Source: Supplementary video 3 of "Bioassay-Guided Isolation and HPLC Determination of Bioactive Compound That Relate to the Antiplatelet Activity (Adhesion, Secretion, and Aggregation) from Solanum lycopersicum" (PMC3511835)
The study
The authors fractionate ripe tomato, test the fractions and a purified compound on platelets from healthy volunteers, and measure adhesion, secretion and aggregation. In the flow assay, whole blood is perfused through collagen-coated microfluidic channels.

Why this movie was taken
It is one of three flow movies (saline control, tomato aqueous extract, adenosine). By the order of the supplementary list this is citrated human blood preincubated for 1 h with aqueous extract (1 mg/mL); the file itself carries no label, so the treatment is not certain. Calcein-AM (4 µM), a fluorescent dye, was added to the blood to make platelets visible (white on black). Single greyscale panel, inverted fluorescence microscope, field in the middle of the channel. Perfusion was for 10 min at a wall shear rate of 1000 per s; recording is stated as 30 frames per min. The movie's exact time span, the flow direction and a scale bar are not given.

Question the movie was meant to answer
Do platelets adhere and form aggregates on collagen under flow in this blood, and if so when, where and how much of the surface do they cover?

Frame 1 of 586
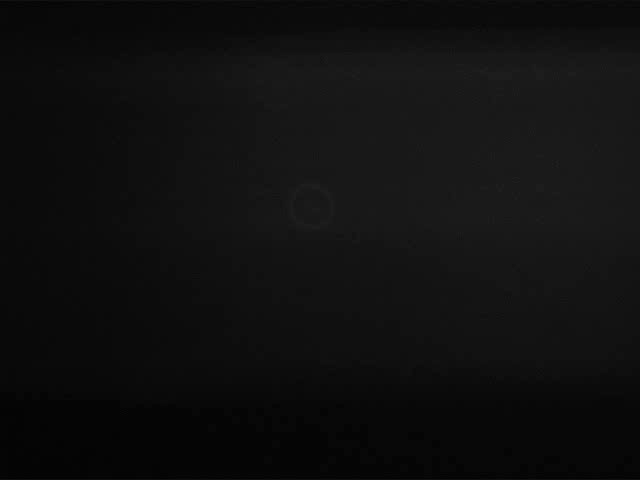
The system is a stripped-down injured vessel: citrated human blood is driven over fibrillar collagen, the matrix a wound exposes. In flowing blood, red cells crowd platelets toward the wall. At about 1000 per s, platelets are known to be caught first by GPIb binding to von Willebrand factor on the collagen, slowing them enough for GPVI and integrin α2β1 to engage. GPVI signalling then triggers release of ADP and thromboxane, which recruit more platelets, and activated αIIbβ3 links them through fibrinogen and von Willebrand factor. Citrate limits thrombin and fibrin formation, so growth should depend mostly on platelets. Calcein, trapped after esterases cleave its AM form, reports cells with intact membranes; leukocytes can take it up too. The experiment asks whether blood probably treated with tomato extract still passes through capture, activation and aggregation.

For now, the channel shows only a diffuse glow between two dark margins, but the margins are blurred, so the collagen is out of focus and single platelets would be spread too thin to see. The lone mid-channel ring is the form a bright compact body takes when defocused, so a cell or small platelet group may already be there. This frame therefore cannot serve as a zero-adhesion baseline.

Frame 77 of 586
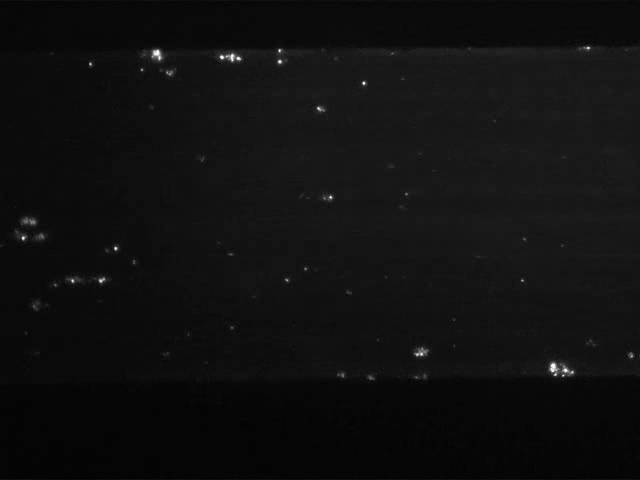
Platelets are now being captured from flowing blood, and a few sites have gone on from adhesion to aggregation. The start of capture is not seen: when the collagen comes into focus at about frame 17, some thirty bright spots already lie in the channel, including a mid-channel group that soon loses most of its members. Passing calcein-loaded cells leave streaks, while small bright spots, probably single platelets or small groups, stay fixed on the collagen. Three spots at one end of the field swell into a lobed cluster, a neighbouring pair extends into a row along the flow axis, and clusters enlarge beside both side walls. Growth at occupied sites suggests that attached platelets recruit others, probably through ADP, thromboxane and αIIbβ3 bridges; lower shear near the side walls may help retention there.

Attachment remains reversible: one mid-channel cluster forms, compacts, then stretches toward the lobed-cluster end and vanishes between successive images, most likely torn off by drag, and other spots are transient. Most collagen is still bare, at about 1% covered, but without the saline control this cannot be called inhibition.

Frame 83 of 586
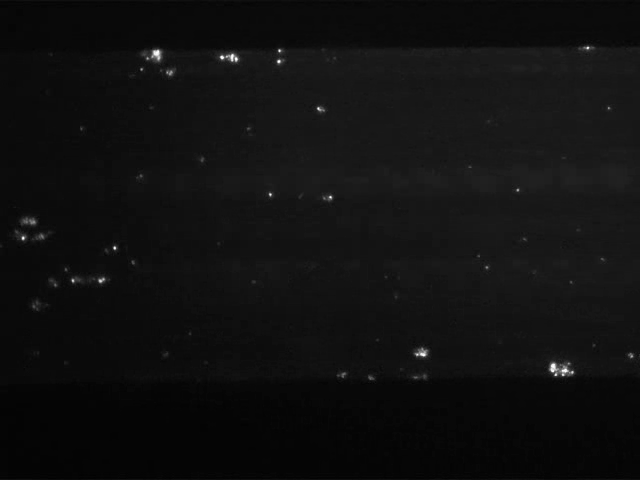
The system now shows a two-tier surface: established aggregates resist the flow, while many single platelets on or near the collagen are replaced. The clusters along both side walls, the lobed cluster and the row keep their positions and shapes without clear growth, as expected if αIIbβ3 bridges and firm collagen contacts share the drag. By contrast, several isolated mid-channel spots are gone and others appear elsewhere. A loose group near one side wall shrinks to about one spot, probably through partial detachment, though loss of focus could look similar.

Much of this turnover may be brief GPIb–von Willebrand factor tethering that fails before GPVI and integrins secure the cell, or simply platelets passing through; the images change in steps and look repeated between them, so brief persistence does not prove adhesion. A spot beside one end of the row looks stronger and another appears nearby, suggesting possible local recruitment, but covered area hardly rises.

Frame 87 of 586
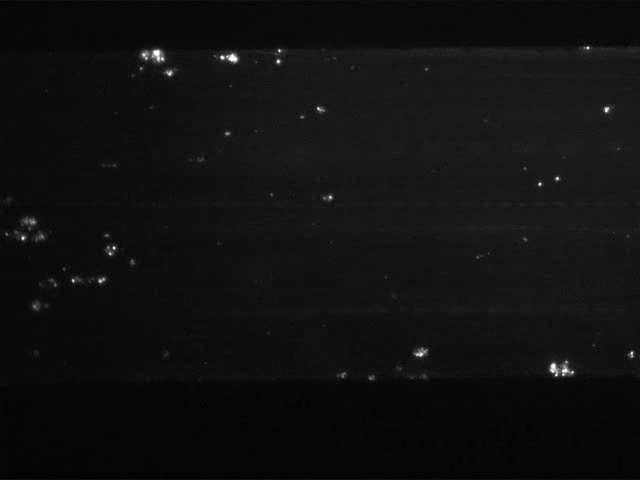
Local recruitment is now clearer: the spot beside one end of the row has become a compact group of three or four, while a faint spot near the far end of the field has brightened in place and the cluster at one side wall gains bright points on its flank. This supports the earlier suggestion that secured platelets capture passing ones, probably through released ADP and thromboxane and αIIbβ3 bridging. A leukocyte with patchy calcein could mimic the new group, and refocusing could mimic the brightening.

Capture and loss continue on the surrounding collagen. One mid-channel spot fades greatly, several others vanish, and new spots appear, including a separated pair. Three faint, evenly spaced spots along the flow axis may be one slowly translocating platelet recorded repeatedly, or three weakly held cells. The main change comes as one step, with almost none afterward, so its true speed is unknown. The larger aggregates remain anchored, and most collagen is still bare.

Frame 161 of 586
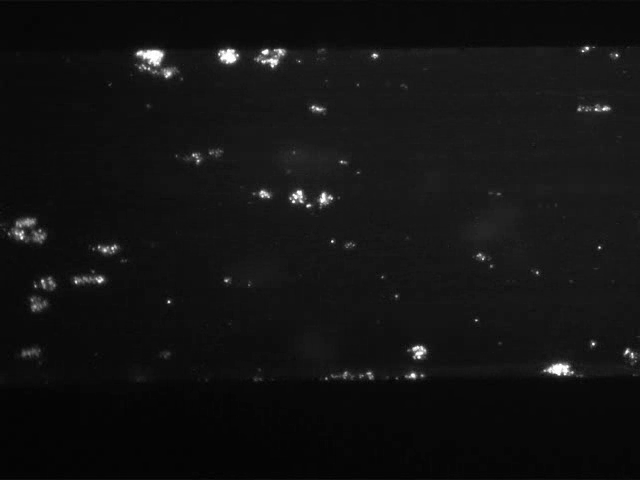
Aggregation now outpaces new anchoring: platelets accumulate mainly where others already hold. In mid-channel, a lone deposit gains first one neighbour, then another between them, and all three enlarge into stable clusters aligned along the flow axis. Near the far end of the field, a long-held spot extends late into a row. Such alignment suggests that anchored platelets alter local flow and release ADP and thromboxane, favouring nearby capture, though patchy collagen could do the same. At the side walls, two small spots grow into a lobed cluster, older clusters fill in, and their neighbour becomes compact, perhaps by packing or contraction, or by losing weakly held platelets.

Many isolated spots, including the earlier separated pair, still vanish. The compact group credited to recruitment at frame 87 soon loses that form before an elongated deposit develops there, so its first gain was less secure than I suggested. Stationary hazes may be out-of-focus aggregates on the opposite wall. Coverage has clearly risen, but most collagen remains bare.

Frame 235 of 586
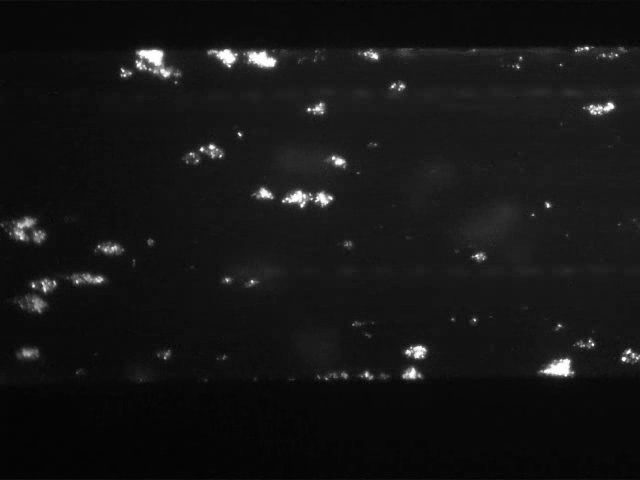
Thrombus growth is now dominated by established aggregates filling in and spreading along the flow axis. A loose, ring-like cluster at one side wall becomes dense, small deposits beside both walls build into clusters, and a weak mid-channel spot gains platelets into a compact group. The middle of the aligned trio widens until it nearly meets its neighbour. Many aggregates extend toward the same end of the field, the one with the lobed cluster. That end is probably downstream: since the start, isolated spots that shifted a short distance between images moved toward it about 60 times and away about 7 times. Stop-and-go creeping along the flow is known from short-lived GPIb–von Willebrand factor bonds [PMC6763557]. The opposite edges of mid-channel aggregates barely move, so platelets are being added on the downstream side, rather than whole aggregates sliding.

Several lone spots disappear, yet two newly arrived ones hold, as expected if integrins have secured them. Loose extensions are less stable: one cluster lengthens and soon shortens, and the far-end row I read as growth at frame 161 quickly contracts, so part of it was probably weakly attached or moving. Blurred trains crossing the channel are probably leukocytes or detached aggregates above focus. Coverage rises, but bare collagen still predominates.

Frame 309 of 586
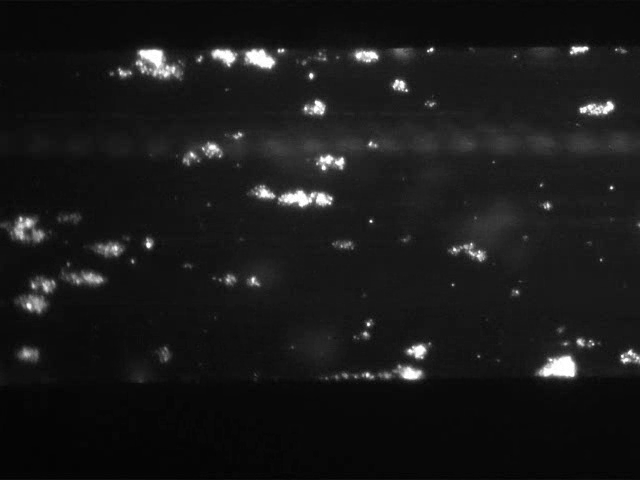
Coverage is rising mainly because aggregates bridge gaps to platelets held beside them. In mid-channel, one compact group first gains a string of platelets on the side facing the lobed cluster, then fills in; another joins a spot that had been separate, making a continuous oblique row. Two members of the aligned trio now touch, and a cluster at one side wall merges with part of the row beside it. This again points toward that end of the field, supporting flow-guided addition; αIIbβ3 bridges are probably the links that close the gaps.

New anchoring continues more slowly: a lone platelet-sized spot beside one side wall and a faint deposit near the lobed cluster both arrive midway and hold, while a bright isolated spot mid-interval is soon lost. No large aggregate detaches, so adhesion and aggregation both persist in this blood, though bare collagen still predominates. The broad, evenly spaced blurred train is probably one body passing above focus, recorded repeatedly.

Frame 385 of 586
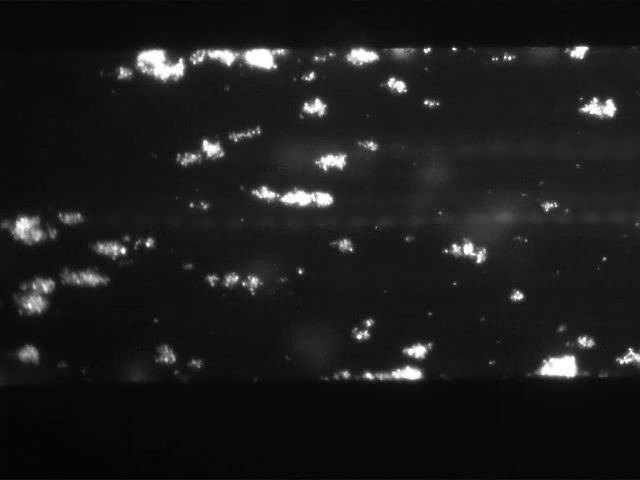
Platelets newly held on collagen are now becoming aggregates themselves, while older aggregates fill in. A lone mid-channel spot arrives early, holds, then gains a second member. The lone platelet beside one side wall that anchored in the last interval becomes a small group, and the faint deposit near the lobed cluster brightens. This order, anchoring then neighbours, fits firm GPVI/integrin adhesion followed by ADP- and thromboxane-driven recruitment, though these signals are not imaged.

Most additions again face the lobed-cluster end, but one small deposit first gains a platelet on its opposite side, then the gap fills into an oblique row, so the downstream bias is not absolute. A bright mid-channel spot holds, shifts once toward the lobed-cluster end, then holds again. It more likely slid under drag than was replaced, because isolated spots that shift a short distance in this interval move that way about seven times as often as the other.

Loose additions still fail: one extension and one side bulge vanish, and a wall-side row loses outlying spots. No large aggregate detaches; bare collagen still predominates.

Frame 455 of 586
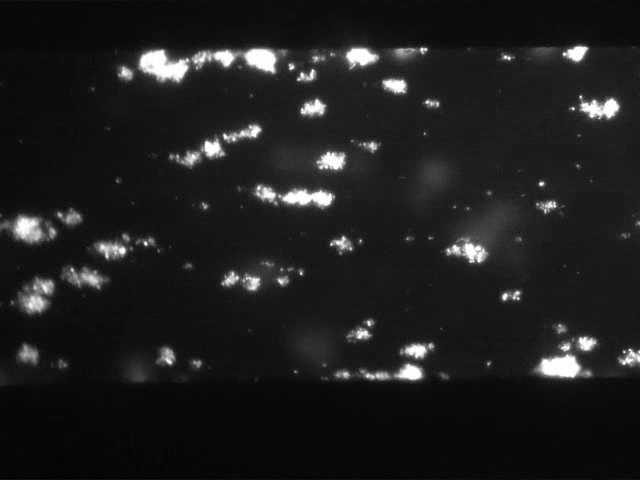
Thrombus growth continues mainly by consolidation, but small multicellular aggregates are not all secure. In mid-channel, one of three neighbouring clusters vanishes in a single step while the other two hold, so drag probably broke its attachment as a unit. On the opposite side of that pair, a faint spot then builds into a small cluster over several images and later gains scattered neighbours, more like local recruitment than recapture of the lost piece.

The oblique row thickens and extends until it nearly bridges to the compact group beside it, while other mid-channel aggregates fill in, probably through further αIIbβ3 links and packing. Near one side wall, a small deposit gains a companion. Loose material is still remodelled: a string toward the lobed-cluster end appears and disappears, and an elongated deposit separates into two lobes, through loss or contraction. The large aggregates remain anchored and coverage rises modestly, but bare collagen still predominates.

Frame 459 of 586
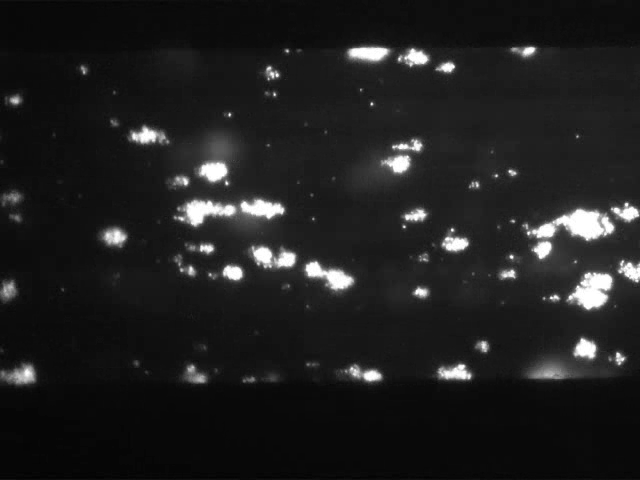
The thrombi have not rearranged; the view has moved along the channel to a neighbouring stretch of collagen. Aggregates at the lobed-cluster end keep their mutual spacing but now lie at the opposite edge, so they remain anchored. The others left view and cannot be counted as detached, nor can the newly visible ones be counted as freshly formed. The retained aggregates look brighter and more sharply granular, probably from better focus or position in the field rather than growth.

This stretch shows that adhesion and aggregation were not confined to the first field: compact multicellular aggregates, rows along the flow axis and small deposits at both side walls coexist with lone platelets, and bare collagen still predominates. Several aggregates carry looser platelets on the side facing away from the retained group, the same direction as the earlier additions, which fits flow-guided recruitment, although their assembly here was not seen. Coverage changes across this move cannot be read as kinetics.

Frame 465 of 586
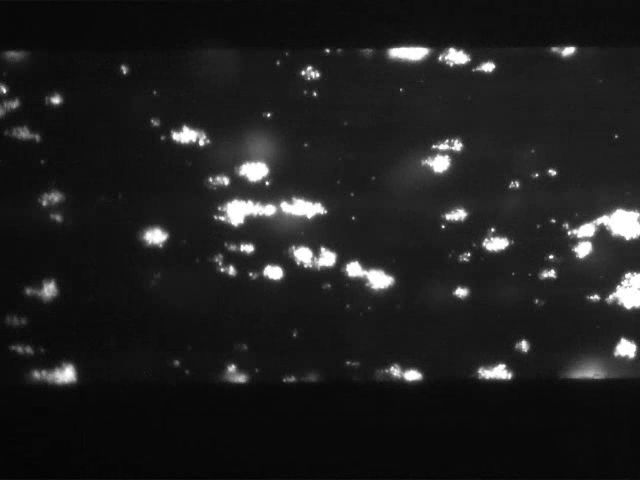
The thrombi stay put while the view moves on by a short second step in the same direction, so this interval tests attachment rather than growth. Nearly all aggregates, and most platelet-sized spots between them, shift together with their spacing unchanged. Those single cells are therefore anchored to the channel, probably through integrins on collagen, and are not cells passing in the flow. The stationary hazes travel with them too, which supports out-of-focus deposits on another channel surface rather than an optical glow.

A little turnover remains: one isolated spot near a side wall is lost, and a faint mid-channel spot becomes a small pair, perhaps by capture or only by a change in visibility. The newly exposed collagen carries more aggregates in mid-channel and along the side walls, some with loose extensions on the side away from the retained group. These are blurrier, so their size is uncertain. Aggregates leaving view have not detached. Adhesion thus extends further along the channel, though bare collagen still predominates.

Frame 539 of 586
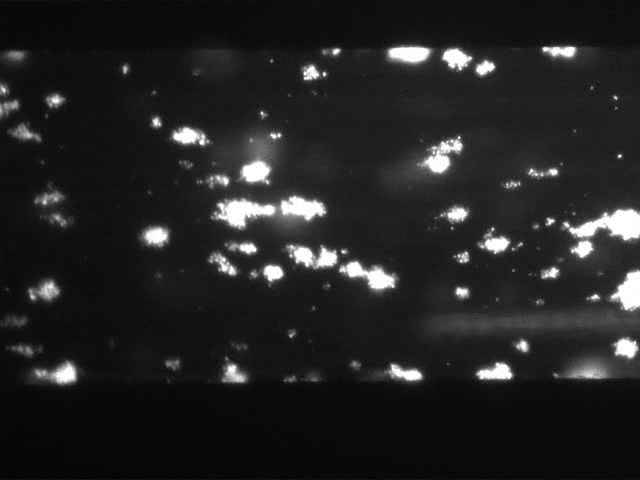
With the view held still, the thrombi resume visible growth, mainly by closing gaps between neighbours. Two separate mid-channel spots gain platelets between them and become a stable row, while a nearby oblique pair of clusters comes into contact. A string beside the large retained aggregate thickens, and scattered platelets in another group condense into an oblique row. Step-by-step filling fits local recruitment and αIIbβ3 bridging, although packing may contribute.

Several additions face the newly exposed stretch, and one cluster at a side wall lengthens that way; their assembly is now seen here, strengthening the case for flow-guided growth. A few small additions on opposite sides show that the bias is incomplete.

Small deposits also enlarge, but a faint pair near one side wall is lost. The late broad streak is probably a leukocyte or detached aggregate passing above focus. No large aggregate detaches, and although coverage rises modestly, bare collagen still predominates.

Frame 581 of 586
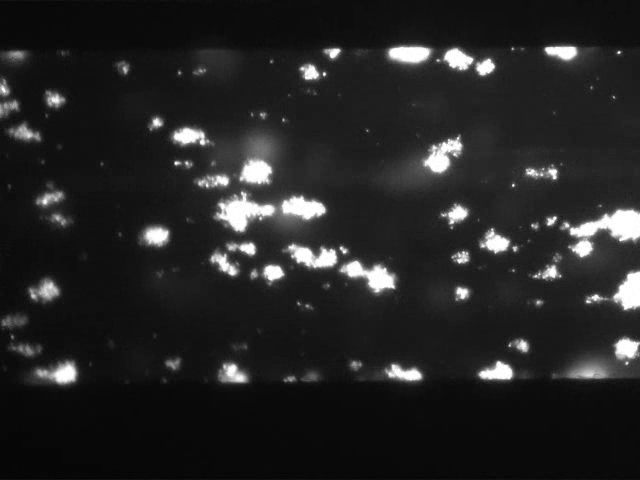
Consolidation still drives thrombus growth, while lightly held platelets continue to fail. A small deposit beside the large aggregate at the retained end gains platelets across the remaining gap and nearly joins it. Another small mid-channel deposit spreads toward the newly exposed stretch and holds that form, adding to the flow-axis bias. Elsewhere a scattered row fills in, and two close deposits at one side wall become a single compact one. This again fits local recruitment and αIIbβ3 bridging, with packing probably contributing.

Attachment time alone does not guarantee survival. A lone platelet-sized spot and a small pair hold over several images, then vanish. A small loose row spreads briefly, then is reduced to one spot, while the string beside it keeps its hold and becomes denser. Probably too few firm links shared the drag.

No large aggregate detaches. Late in the recording, this blood still supports adhesion and aggregation, though much collagen remains bare; whether the extract reduced coverage requires the saline control.

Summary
In this model of a wounded vessel, flowing platelets are probably caught on collagen through von Willebrand factor and GPIb, then secured by GPVI and integrins. Secured cells probably recruit others through ADP, thromboxane and αIIbβ3 bridging. None of these molecules is imaged. Times are frame numbers: most images repeat for four or five frames, so the 586 frames hold only about 125 different images, which would be about 4 min at the stated rate or one every 5 s if they span the 10 min perfusion.

Frame 1 is out of focus, and when the collagen comes into focus at about frame 17 some thirty bright spots are already in view. By frame 77 the first clusters had formed near both side walls and at one end. Through frame 161 many lone platelets came and went while occupied sites grew. From 161 to 455 aggregates filled in, spread mainly along the flow axis, probably downstream, and merged, and some newly anchored platelets founded clusters. One small cluster was lost as a unit before 455. The view moved along the channel around 459–465, exposing more aggregates. By 581 gaps were still closing, no large aggregate had been seen to detach, and bare collagen still predominated.

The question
Partly answered. Platelets clearly adhere and aggregate in this blood: deposits are small by 17, multicellular by 161 and still growing at 581. They form near both side walls and across mid-channel, and frame 459 shows the same in a neighbouring stretch. Aggregates cover roughly 1% between the walls at 87, 2.5% at 161, 6% at 309, 10% at 455 and 14% at 581. These values can halve or rise by half or more with the brightness cut-off (9–22% at 581), and the last comes from a different stretch. First attachment was not recorded. This movie alone cannot show whether extract reduced adhesion. Measured the same way, the paper's recording that is probably the saline control ends near 34%, with bright aggregates across the field, and the probable adenosine recording stays near 1%, mostly as single platelets. An intermediate value fits partial inhibition, but these are single recordings with unmatched brightness and timing. In related work from the tomato field, an aqueous fraction cut platelet coverage by 55 ± 12% [PMC3789491].

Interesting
First, aggregates extend mostly toward one end of the channel, in both stretches. Isolated spots that shift a short distance between images move the same way about five times as often as the other (121 against 25), so that end is probably downstream, while the opposite edges of aggregates move much less. Aggregates may shelter platelets on their downstream face, trap creeping ones there or release agonists that flow carries along. The bias is fairly sure, its cause is not. Reversing flow over the same collagen, with tracer beads, would separate flow from collagen pattern.

Second, attachment fails both singly and collectively: spots that held over several images vanish, and a small cluster disappears in one step. The weak link may be the collagen contact rather than platelet–platelet bonds. I am moderately sure of the losses, less of the mechanism. Faster confocal imaging with stepped shear and α2β1 or αIIbβ3 blockade would test it.

Third, growth concentrates at scattered sites while nearby collagen stays bare. Recruitment could do this, but so could patchy collagen or von Willebrand factor. The pattern is sure, the cause open. Labelling both proteins before perfusion, then blocking P2Y12 and thromboxane, would distinguish them.

